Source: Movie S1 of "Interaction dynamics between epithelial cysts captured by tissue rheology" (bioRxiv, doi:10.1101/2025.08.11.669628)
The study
The authors grow pairs of epithelial cysts (a fluid-filled lumen enclosed by a single layer of cells) from MDCK dog kidney cells. Single cells are trapped in microfabricated cavities 17 µm wide and 15 µm apart, then covered with Matrigel. Pairs are followed by microscopy, normal cells are compared with E-cadherin knock-out cells, and the mechanics of the cell layer are measured.

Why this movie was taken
It is an example time-lapse of a wild-type pair, starting at day 2 after seeding. ZO1-mNeonGreen (green) marks the tight-junction protein ZO1; H2B-mCherry (magenta) marks histone, so nuclei. There is one panel, with one cyst on the left and one on the right. Each frame is a Z-projection, so cells at different depths overlap. The printed clock is in hours, from 00 to 41, with 42 frames, so about 1 h apart. Scale bar 20 µm.

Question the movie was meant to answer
How do two neighbouring cysts, and the region between them, change in shape and arrangement over time, and how fast?

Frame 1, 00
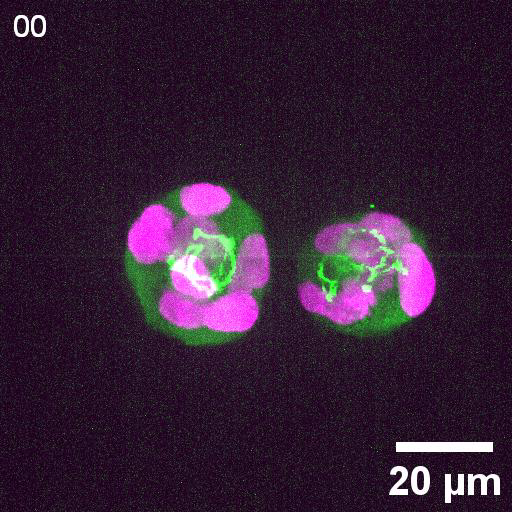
Each MDCK cyst is a clonal ball of epithelial cells that polarises against the surrounding Matrigel: basal faces point outward, apical faces inward onto a lumen. ZO1 sits at the tight junctions, where apical meets lateral membrane, so its network outlines the apical surface of each cell and, collectively, the lumen. In MDCK cysts generally, ion transport into the sealed lumen draws in water and inflates it, while division enlarges the wall. Neighbours' E-cadherin can bind once their membranes touch, but a basal surface and its matrix normally face outward. The experiment asks what happens when two growing cysts meet: whether they stay apart, flatten against each other, or rearrange their junctions and lumens, and how fast.

At this point the two cysts are small and separate, about 30 and 27 µm across. Diffuse ZO1 fills their cytoplasm and so shows the cell edges, not just the nuclei, which makes the gap of roughly 6 µm a real space between the cells. Each has about six to eight distinguishable nuclei, though overlap in the projection makes this count approximate. In the larger cyst, nuclei lie mostly at the periphery around one central ZO1 basket, consistent with a single small lumen and established polarity. The smaller cyst has a compact ZO1 ring on the side facing its neighbour and a larger branched network farther away, joined by a hazy ZO1 band, so it has either two apical sites close together or one irregular one.

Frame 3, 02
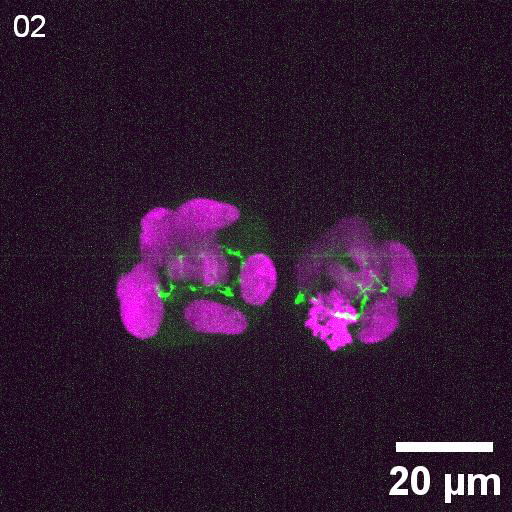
Both cysts are reshuffling their cells while remaining separate. Nuclei change places around the lumen from hour to hour, too far to match individually. This may be whole-cyst rotation, known in MDCK cysts in Matrigel, but hourly projections cannot separate it from cells exchanging neighbours.

In the smaller cyst, a cell on the side nearer its neighbour has entered mitosis by clock 02: its H2B signal is condensed and knobbly, consistent with late prophase or prometaphase, whereas no nucleus looked like this an hour earlier. Division will add a cell to the wall if completed.

ZO1 in this cyst formed adjoining polygons at clock 01, so the apical sites seen at 00 may be connected, though a separate peripheral patch at clock 02 leaves this open. The larger cyst keeps a central ZO1 basket, now broader and flatter, which could be reorientation rather than lumen growth. Facing nuclei part to about 8 µm at 01 and come to about 3–4 µm at 02, a swing too fast for growth that fits nuclei being carried toward and away from the front. ZO1 and H2B dim together, so the weaker junction signal need not mean junction loss.

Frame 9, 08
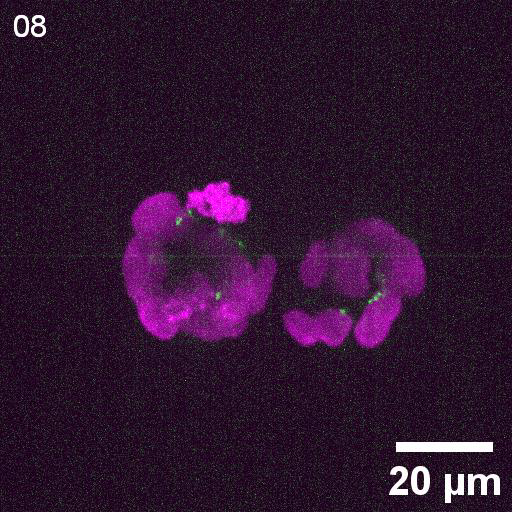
Both cysts are adding cells to their walls while staying separate. In the smaller cyst, the mitotic cell had left mitosis by clock 03, with two compact, smooth nuclei near its position, probably its daughters. In the larger cyst, the nuclei form a ring around an H2B-poor centre by clock 07, with perhaps ten or more visible. That fits a lumen opening inside a growing monolayer, although the cyst is still only about 32 µm wide along the pair axis. At 07 a small, bright, two-lobed chromatin mass, about 7 by 3 µm, lies in its wall facing the neighbour and is probably a late mitotic figure, though a dying cell is possible. At 08 another wall cell has condensed, knobbly chromatin, so a further division is starting.

By clock 04 the smaller cyst's ZO1 formed one large basket with a small patch nearer the neighbour, but from 05 to 08 it lies in two groups again, about 10 µm apart, so a lasting merger of apical sites is not shown. ZO1 fades to puncta in both cysts by about 06. H2B dims by about a third and then levels off, so bleaching probably contributes, and the retained nuclear ring argues against wholesale loss of epithelial organisation, but weakened or stretched junctions remain possible.

The space between facing nuclei swings between about 3 and 9 µm without steady closure, widest at 05 and narrowest at 07. Because membranes are unlabelled, cytoplasmic contact cannot be excluded.

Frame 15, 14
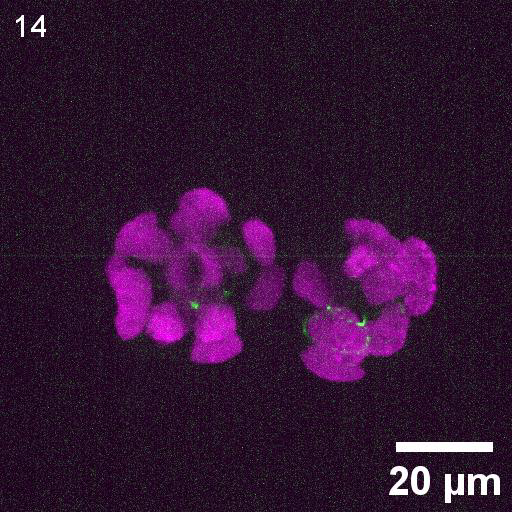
The larger cyst keeps expanding as its cells divide, and the neighbours come closer without merging. Its nuclear outline widens from about 32 to 37 µm, with peripheral nuclei more spread out; those over the centre probably lie in the upper or lower wall. A knobbly mitotic nucleus appears on the far side at clock 09, either the earlier cell carried round by rotation or a second division. At clock 13, two compact chromatin masses about 11 µm apart fit sister sets in late mitosis; neither remains condensed at 14.

The smaller cyst reaches about 34 µm in its long dimension, mostly across the pair axis. ZO1 brightens again and at 14 traces an off-centre ring about 13 µm wide, probably an apical boundary viewed in projection, so earlier fading was not progressive junction loss.

Facing nuclei are now about 2 µm apart, after 3–5 µm in preceding hours. Their basal surfaces may touch, but one frame of unlabelled membranes at unknown depths cannot establish adhesion.

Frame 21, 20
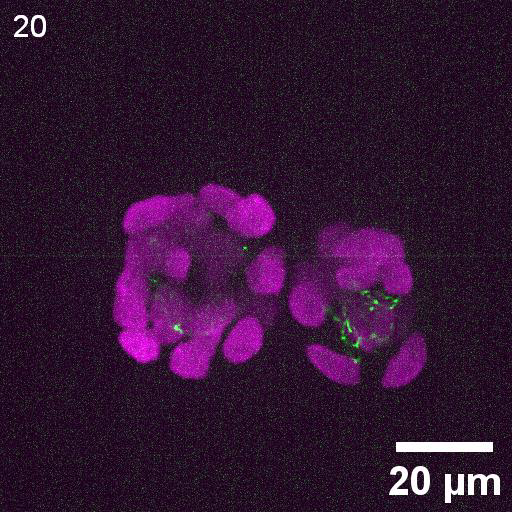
The neighbours part briefly, then settle close together and keep separate epithelial organisation, with no sign of fusion. Facing nuclei reopen to about 4–5 µm at clocks 15 and 16, so the approach at 14 did not hold, but from 17 to 20 they stay about 1–2 µm apart. Because basal cytoplasm surrounds each nucleus, the cysts probably touch or are separated only by thin matrix, though unlabelled membranes and projection leave this unproven.

The larger cyst now grows unequally, staying about 32–36 µm wide along the pair axis but reaching 39–41 µm across it. The neighbour may restrict expansion toward it, but uneven division or rotation could do the same. Its nuclei increasingly border an H2B-poor centre with ZO1 puncta around it, consistent with an opening lumen.

Proliferation continues. Knobbly mitotic chromatin on the smaller cyst's far side at clock 15 is gone an hour later, when one compact, bright mass lies elsewhere in the wall, perhaps a later stage of the same division. Two compact masses about 14 µm apart in the larger cyst at 17 may be separating sisters. The smaller cyst barely enlarges, but its ZO1 basket stays bright and about 14–16 µm wide, so its apical domain persists away from the interface.

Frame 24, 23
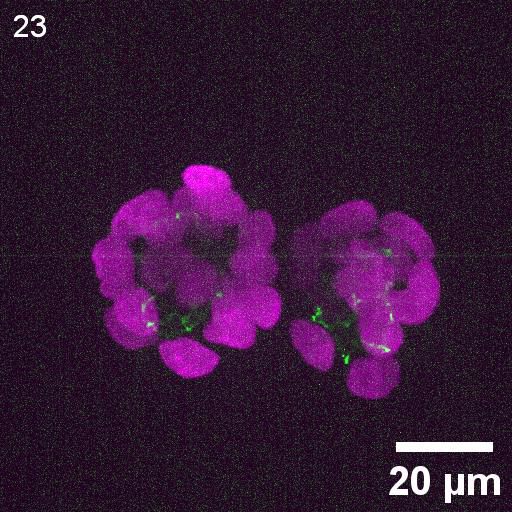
Both cysts are now expanding, mainly on their free sides, while their facing fronts hold almost still. The larger cyst's nuclear outline grows from about 35 to 40 µm along the pair axis, nearly all by its far wall moving outward, and from about 41 to 44 µm across it. Facing nuclei stay within about 1–2 µm of each other. Mutual obstruction or adhesion at the interface would explain this, so the neighbour does not simply stop growth along the pair axis.

The smaller cyst reaches about 41 µm across the axis, up from 31–34 µm in the three preceding frames. Reorientation of a non-spherical cyst may contribute. Its compact ZO1 ring at clock 21, about 14 µm wide, becomes separated segments spanning roughly 17 by 24 µm, suggesting that its apical surface is spreading as the lumen opens, though tilt could mimic this.

The larger cyst's facing nuclei now line up in a straighter row, a possible first sign of flattening, seen in only one frame. No division is clear, and no ZO1 bridges the cysts.

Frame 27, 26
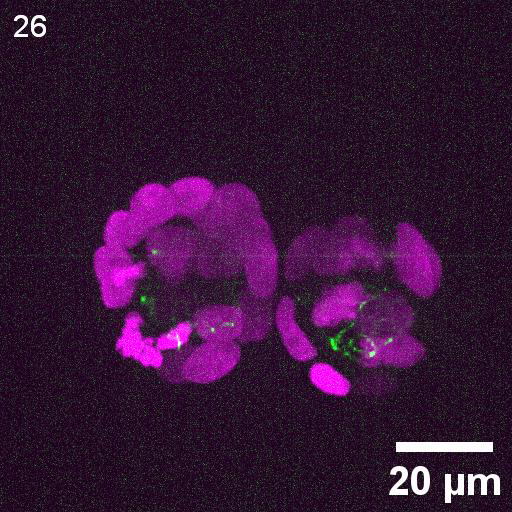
Both cysts enter a burst of division while their shared front stays in place. In the larger cyst at clock 24, a cell on the far side already has clumped, speckled chromatin, probably prophase. In the smaller cyst at 25, one cell shows dense, knobbly chromatin with a small detached clump, fitting prometaphase, and another has speckled, probably prophase chromatin. An hour later a bright, compact nucleus lies near the first, perhaps a daughter. The larger cyst has at least one lumpy mitotic figure at 26; two nearby bright masses could be further plates or separating sisters.

The cells beside the interface now have nuclei elongated along it, first in the smaller cyst at 24 and on both sides by 26, strengthening the case for flattening. Facing nuclei remain within about 1 µm, and the stretch where they lie within 5 µm lengthens to about 20 µm, from 11–17 µm at 21–23. Mutual compression or wall stretching could explain this, but viewing angle contributes.

Outward growth pauses: the larger cyst measures about 38 by 43 µm. The smaller cyst's ZO1 network is again mostly about 13 µm wide, so its broad spread at 23 was probably reorientation rather than sustained lumen opening.

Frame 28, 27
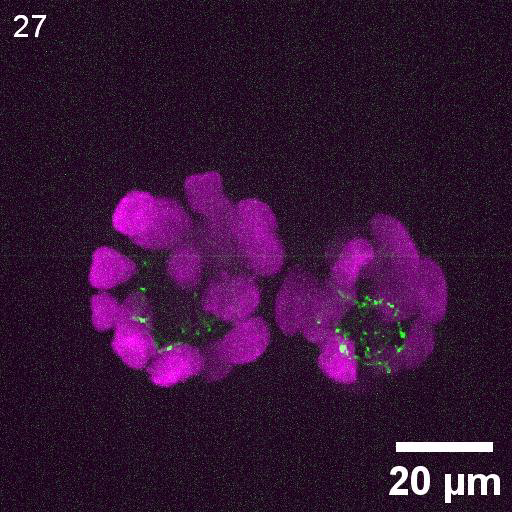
Both cysts move past the mitoses seen at 25 and 26. In the larger cyst, the lumpy mitotic chromatin has gone, and smooth, bright nuclei now line that stretch of wall. These are probably daughters rebuilding interphase nuclei, though hourly sampling and cell movement prevent pairing them with their mothers. The nuclear outline reaches about 40 by 45 µm, only slightly larger than before.

Two ZO1 segments in the larger cyst lie along the inner faces of these wall nuclei, beside the H2B-poor centre. That places tight junctions at the apical side, so division has not visibly disrupted polarity. The smaller cyst shows a clearer beaded ZO1 ring, about 14 by 16 µm, probably its apical boundary turned more face-on rather than suddenly enlarged.

The larger cyst's facing nuclei are now rounder and staggered, and the thin, curved nucleus has gone from the smaller cyst's front, replaced by a broader oval still drawn out along it. At their closest, facing nuclei almost touch in projection. This leaves the cysts tightly apposed but weakens the earlier case for stable flattening: cells beside the interface may be moving or rotating past it. No ZO1 bridges the cysts.

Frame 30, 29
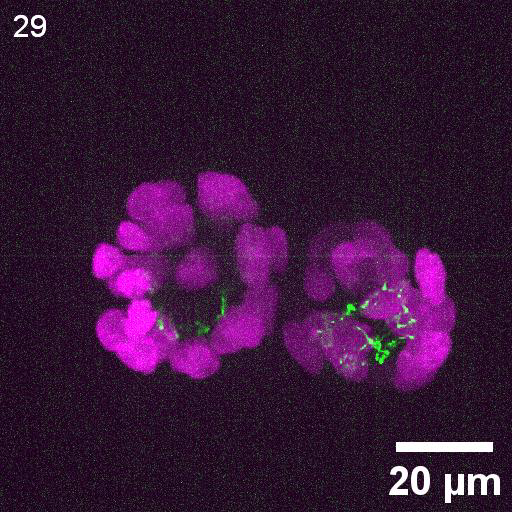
Both cysts stay almost unchanged in outline while the larger one keeps dividing. In the larger cyst at 28, one far-side cell has a dense chromatin bar with a small detached clump outside it, fitting a metaphase plate with perhaps an unaligned chromosome. A second cell, nearer the neighbour, has knobbly prometaphase-like chromatin. By 29 both figures are gone and several small, bright, smooth nuclei crowd the far wall; some are probably new daughters, though individual pairs cannot be assigned.

The larger cyst stays about 40 by 43 µm and the smaller about 36 µm across, so added cells are packed in before any visible expansion. In the larger cyst, ZO1 still lines the inner face of the wall, including the side toward its neighbour, so apical polarity persists there. The smaller cyst's ZO1 ring becomes bright, partly polygonal outlines spanning about 20 µm; rotation toward a face-on view or junction remodelling could explain this. Facing nuclei remain roughly 1–4 µm apart, without ZO1 bridging.

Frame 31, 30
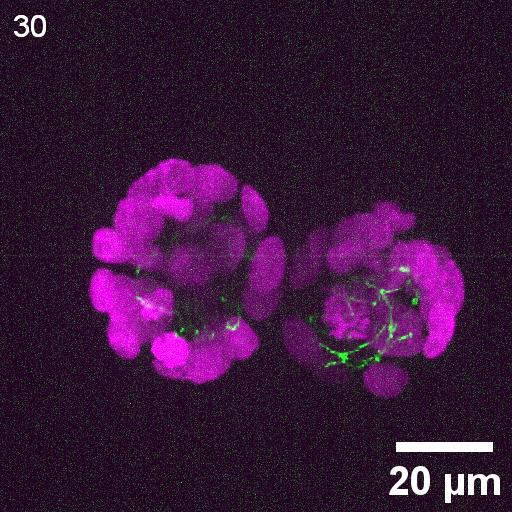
Both cysts keep dividing and now lengthen along their shared front rather than toward each other. The larger cyst's nuclear outline goes from about 43 to 46 µm across the pair axis and the smaller's from about 36 to 41 µm, while along the axis they stay near 40 and 37 µm. Resistance at the contact could steer growth this way, but rotation of non-spherical cysts could contribute.

Nuclei beside the interface are again elongated, steeply along it in the larger cyst and obliquely in the smaller, with about 1 µm between the nearest pair. This revives the case for flattening, though it has come and gone before.

In the larger cyst, a dense chromatin bar near the lumen fits a metaphase plate; in the smaller, a knobbly nucleus fits prophase or prometaphase. The smaller cyst's ZO1 now forms straighter lines meeting at bright vertices, still spanning about 20 µm, so its apical surface may truly be spreading. No ZO1 bridges the cysts.

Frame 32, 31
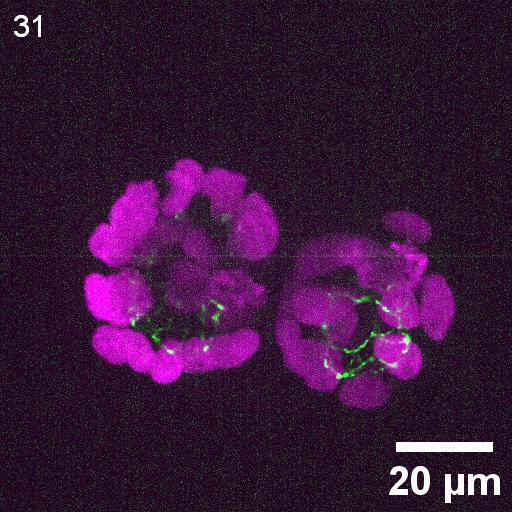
Both cysts replace the cells beside their shared front and keep dividing, without changing size. The larger cyst stays about 40 by 47 µm and the smaller about 37 by 41 µm. The steeply elongated nucleus in the larger cyst has given way to a broader oval one and a mottled nucleus, while the smaller cyst's front nuclei now follow one another along a smooth, curved margin, some drawn out along it. Facing nuclei are roughly 2–3 µm apart at their closest. Nuclear flattening is therefore transient in the larger cyst but present in the smaller, probably because cells move or rotate past the interface.

The mottled nucleus fits prophase or prometaphase, so a cell near the neighbour can probably still enter mitosis. The larger cyst's metaphase bar has gone, but its daughters cannot be identified. In the smaller cyst, the knobbly central nucleus has gone, and irregular, condensed chromatin on the far side could be that cell displaced or another entering mitosis.

The larger cyst's wall nuclei separate more clearly around the H2B-poor centre, with ZO1 on their inner faces, fitting a single-layered wall. The smaller cyst's ZO1 forms long curved lines over about 18 µm, so its apical domain persists, without bridging.

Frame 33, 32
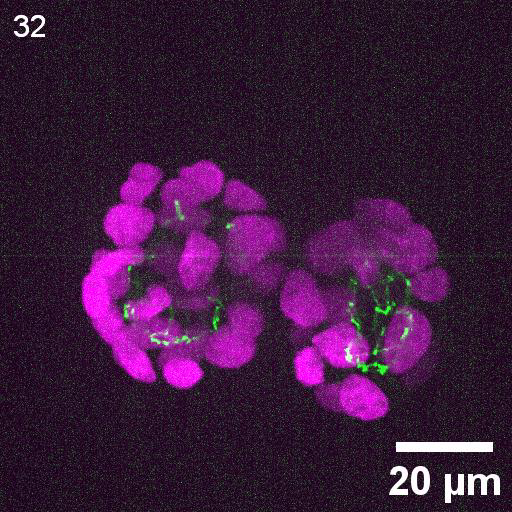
Both cysts pass out of the latest mitoses, and the smaller one lengthens along the shared front. The mottled nucleus in the larger cyst and the irregular chromatin on the smaller cyst's far side are gone, and no jagged chromatin or plate remains, so both cells have probably divided. A compact, two-lobed bright mass lying inward in the larger cyst's far half could be young daughters, but none can be traced.

The smaller cyst goes from about 41 to 46 µm across the pair axis and narrows slightly along it, to about 35 µm. Its ZO1 basket is also longer that way, about 20 by 13 µm, so cell layer and apical domain share an orientation. An hourly change this large suggests rotation or cell rearrangement more than growth. The larger cyst, about 42 by 47 µm, shows more continuous ZO1 around its H2B-poor centre, probably an apical boundary turned into view.

Facing nuclei again nearly touch, without ZO1 bridging. The larger cyst's far wall now also has nuclei drawn out along its surface, so elongation beside the interface need not mean compression by the neighbour.

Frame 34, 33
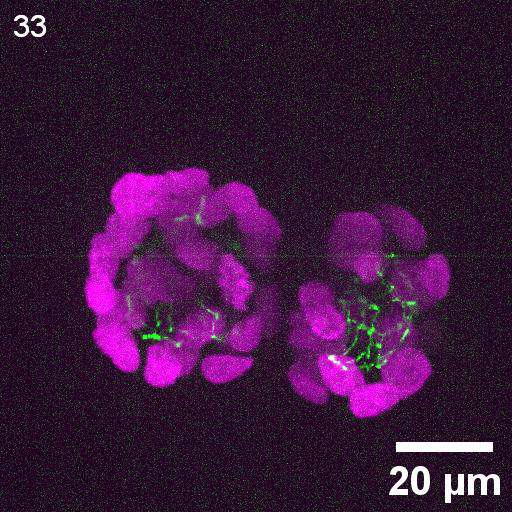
The larger cyst starts another division while its wall cells settle into a more continuous ring. A cell toward the neighbour now has mottled chromatin with a jagged edge, fitting late prophase or prometaphase; no nucleus looked like this an hour earlier, so the pause in mitosis was brief. Its chromatin lies inward of the outermost nuclei, perhaps because dividing epithelial cells often round up apically, though it could belong to the upper or lower wall.

The larger cyst's ZO1 basket breaks into short segments, some meeting in three-way vertices as expected where three cells join. The smaller cyst's ZO1 resolves into a fine mesh of small polygons, about 16 by 24 µm, probably many cells' apical borders seen more face-on; a wider apical surface is possible.

The nuclear outlines, about 41 by 46 and 34 by 44 µm, are slightly smaller, no more than rotation could produce. Facing nuclei are again about 2–4 µm apart, without ZO1 bridging, so their near-touching at 32 did not mark progressive closure.

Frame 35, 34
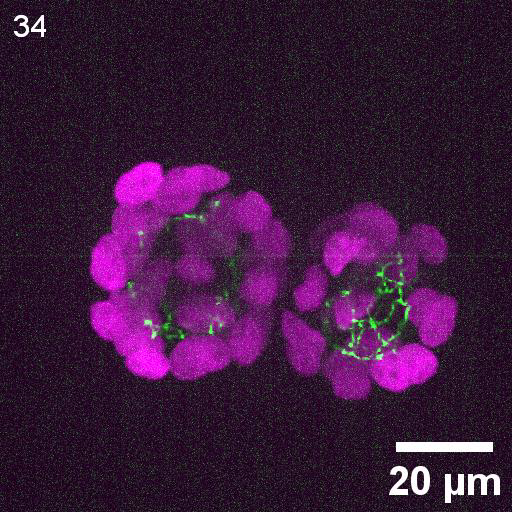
The smaller cyst shifts its cells into a rounder, better spaced ring, and the larger finishes or moves past its latest mitosis. The smaller cyst's nuclear outline goes from about 34 by 44 to 36 by 41 µm, shorter along the shared front and wider across it. Reversing the elongation of clock 32 this quickly fits rotation or rearrangement better than growth. Its ZO1 fragments now join into larger, more continuous polygons over about 16 by 22 µm, probably apical borders turned face-on, though junction remodelling may contribute.

In the larger cyst, the jagged mitotic chromatin is gone and a smooth nucleus lies nearby, so that cell has probably divided, though no sister pair can be assigned. ZO1 segments ring its H2B-poor centre, so the lumen still has an apical boundary, including toward the neighbour.

Facing nuclei remain about 2–4 µm apart. One in the smaller cyst is wedge-shaped, tapering toward the front rather than flattening against it, perhaps from crowding. No ZO1 bridges the cysts.

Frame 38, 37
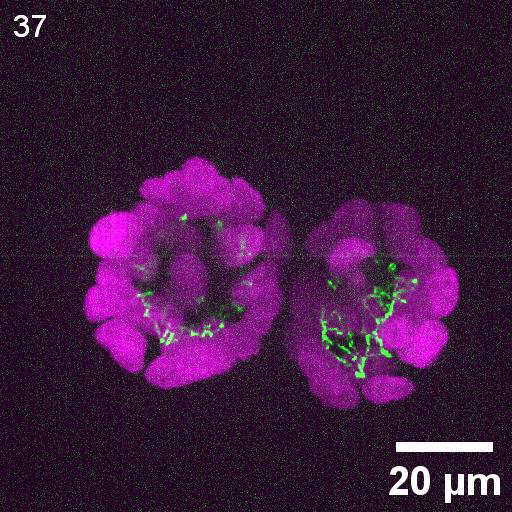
Both cysts enlarge modestly along their shared front, and the cells lining it fit more closely together. The larger cyst's nuclear outline goes from about 41 by 45 to 43 by 48 µm. The smaller lengthens from about 41 to 43–44 µm and stays near 36 µm along the pair axis, though rotation could account for much of that.

In the smaller cyst, a cell in the upper part toward the neighbour has jagged, condensed chromatin at 35, fitting prometaphase. By 36 a short bright bar lies further inward, possibly its metaphase plate after apical displacement. It is gone at 37, so division has probably finished, though daughters cannot be assigned.

The wedge-shaped nucleus at the front gives way to an oval, then to nuclei drawn out along the front at 36 and 37. Facing nuclei are again about 1–2 µm apart, a close fit that has reversed before.

The smaller cyst's ZO1 opens into longer branches over about 20 by 25 µm, suggesting a broader or tilted apical surface. The larger cyst's ZO1 still borders its H2B-poor centre. None bridges the cysts.

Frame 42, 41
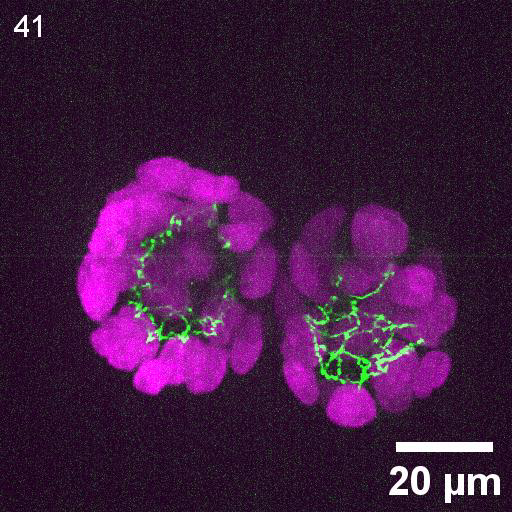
The two cysts end the recording close-fitting but separate, each still dividing around its own ZO1-bounded apical domain. In the smaller cyst, jagged prometaphase chromatin lies inward on the neighbour's side at clock 39 and is gone at 40. In the larger, two dense, roughly parallel bars about 16 µm apart appear at 40, either widely separated anaphase sisters or two metaphase plates. By 41 smooth, compact nuclei near both sites suggest completed division.

The larger cyst's ZO1 now forms a nearly continuous boundary, about 20 by 28 µm, inside its nuclear ring, supporting one lumen. The smaller's branches have become a polygonal mesh about 25 µm wide, consistent with a broad, many-celled apical surface, though tilt contributes.

Nuclear outlines reach about 42 by 49 and 38 by 46 µm, a gain across the pair axis of roughly 0.4–0.5 µm per hour over the movie. The stretch where facing nuclei lie within 5 µm is now about 25 µm, the longest so far, so the neighbours share a broad front. Nuclei elongated along it have recurred on both sides since 36, at changing positions, favouring a flattened interface whose cells still move. No ZO1 bridges the cysts, so lumen fusion is not evident; adhesion remains untested without a membrane label.

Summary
Each MDCK cyst is a polarised epithelial wall that gains cells by division and keeps its tight junctions facing an internal apical domain. At clock 00 the two are separate, about 6 µm apart, with roughly six to eight visible nuclei each. Divisions recur in both, and cells change places throughout, perhaps by whole-cyst rotation. Facing nuclei swing between about 3 and 9 µm apart until 13, come within 2 µm at 14, part to 4–5 µm at 15–16, and stay within about 3 µm from 17. From 20 to 24 the larger cyst's far wall moves outward while the front barely shifts; from 30 growth is mostly along the front. ZO1 dims to puncta by about 06, then returns as more continuous networks by 32–41. By 41 the larger cyst's ZO1 nearly encloses its centre, fitting one lumen, and the smaller has a polygonal apical mesh. No ZO1 joins the cysts.

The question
Partly answered. The neighbours grow into close apposition by about 17 h (00, 14, 17), then keep a shared front without joining their lumens (17–41). Both change from nearly round, or slightly wider along the pair axis, to longer along the front. Nuclear outlines grow about 0.45–0.5 µm/h along the front but about 0.3–0.35 µm/h along the pair axis. The stretch where facing nuclei lie within 5 µm lengthens from almost nothing before 14 to about 10 µm at 14–20, 16 µm at 21–27 and 25 µm at 39–41, with a dip at 28–33; the average is 0.7 µm/h. Cyst centres stay about 34 µm apart until about 20 and reach 39 µm by the end, so enlargement, not mutual approach, closes the gap. Nuclei flattened along the front come and go (26, 30, 36–41), suggesting a flattened interface. Without membrane or matrix labels, and in projection, contact, adhesion and interface curvature remain unproven. Lumen fusion may simply come later: in the study's companion movie of a day-4 pair (Movie S2), two ZO1-lined lumens share a thin partition that opens only after about two days.

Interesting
1. Cells beside the front are repeatedly replaced while the front persists. The cysts may rotate or slip past each other, or cells may exchange neighbours, which would argue against a rigid bond. Both cysts carry the same labels, so a cell crossing from one to the other would go unnoticed here; in the companion movie with differently labelled cysts (Movie S6), an E-cadherin knock-out cell moves onto the normal cyst and around it within about six hours. Confidence is high for movement, low for its mode. Differently labelled wild-type pairs, tracked in three dimensions every few minutes with a laminin label, would separate these.

2. The smaller cyst's ZO1 lies in two linked groups at 00, mostly one basket at 04, and two groups again at 05–08, so its apical sites may not yet have settled into one. MDCK cysts generally form several lumens that later fuse into one, driven mainly by luminal pressure [PMC12238380]. Overlap in projection could mimic this, so confidence is low. Confocal stacks with podocalyxin and ZO1 would test it.

3. Junctional ZO1 falls to about a sixth of its visible area by 06 and then rises about tenfold by 41. H2B also dims by about a third over the first hours, so much of the early fall is probably bleaching, but H2B then stays nearly level, so the later rise is specific to ZO1. It may reflect junction assembly as the apical surface grows, though reorientation or focus contributes. Confidence is moderate for the rise, low for its cause. Calibrated three-dimensional ZO1 intensities, fixed unbleached controls and FRAP would test it.

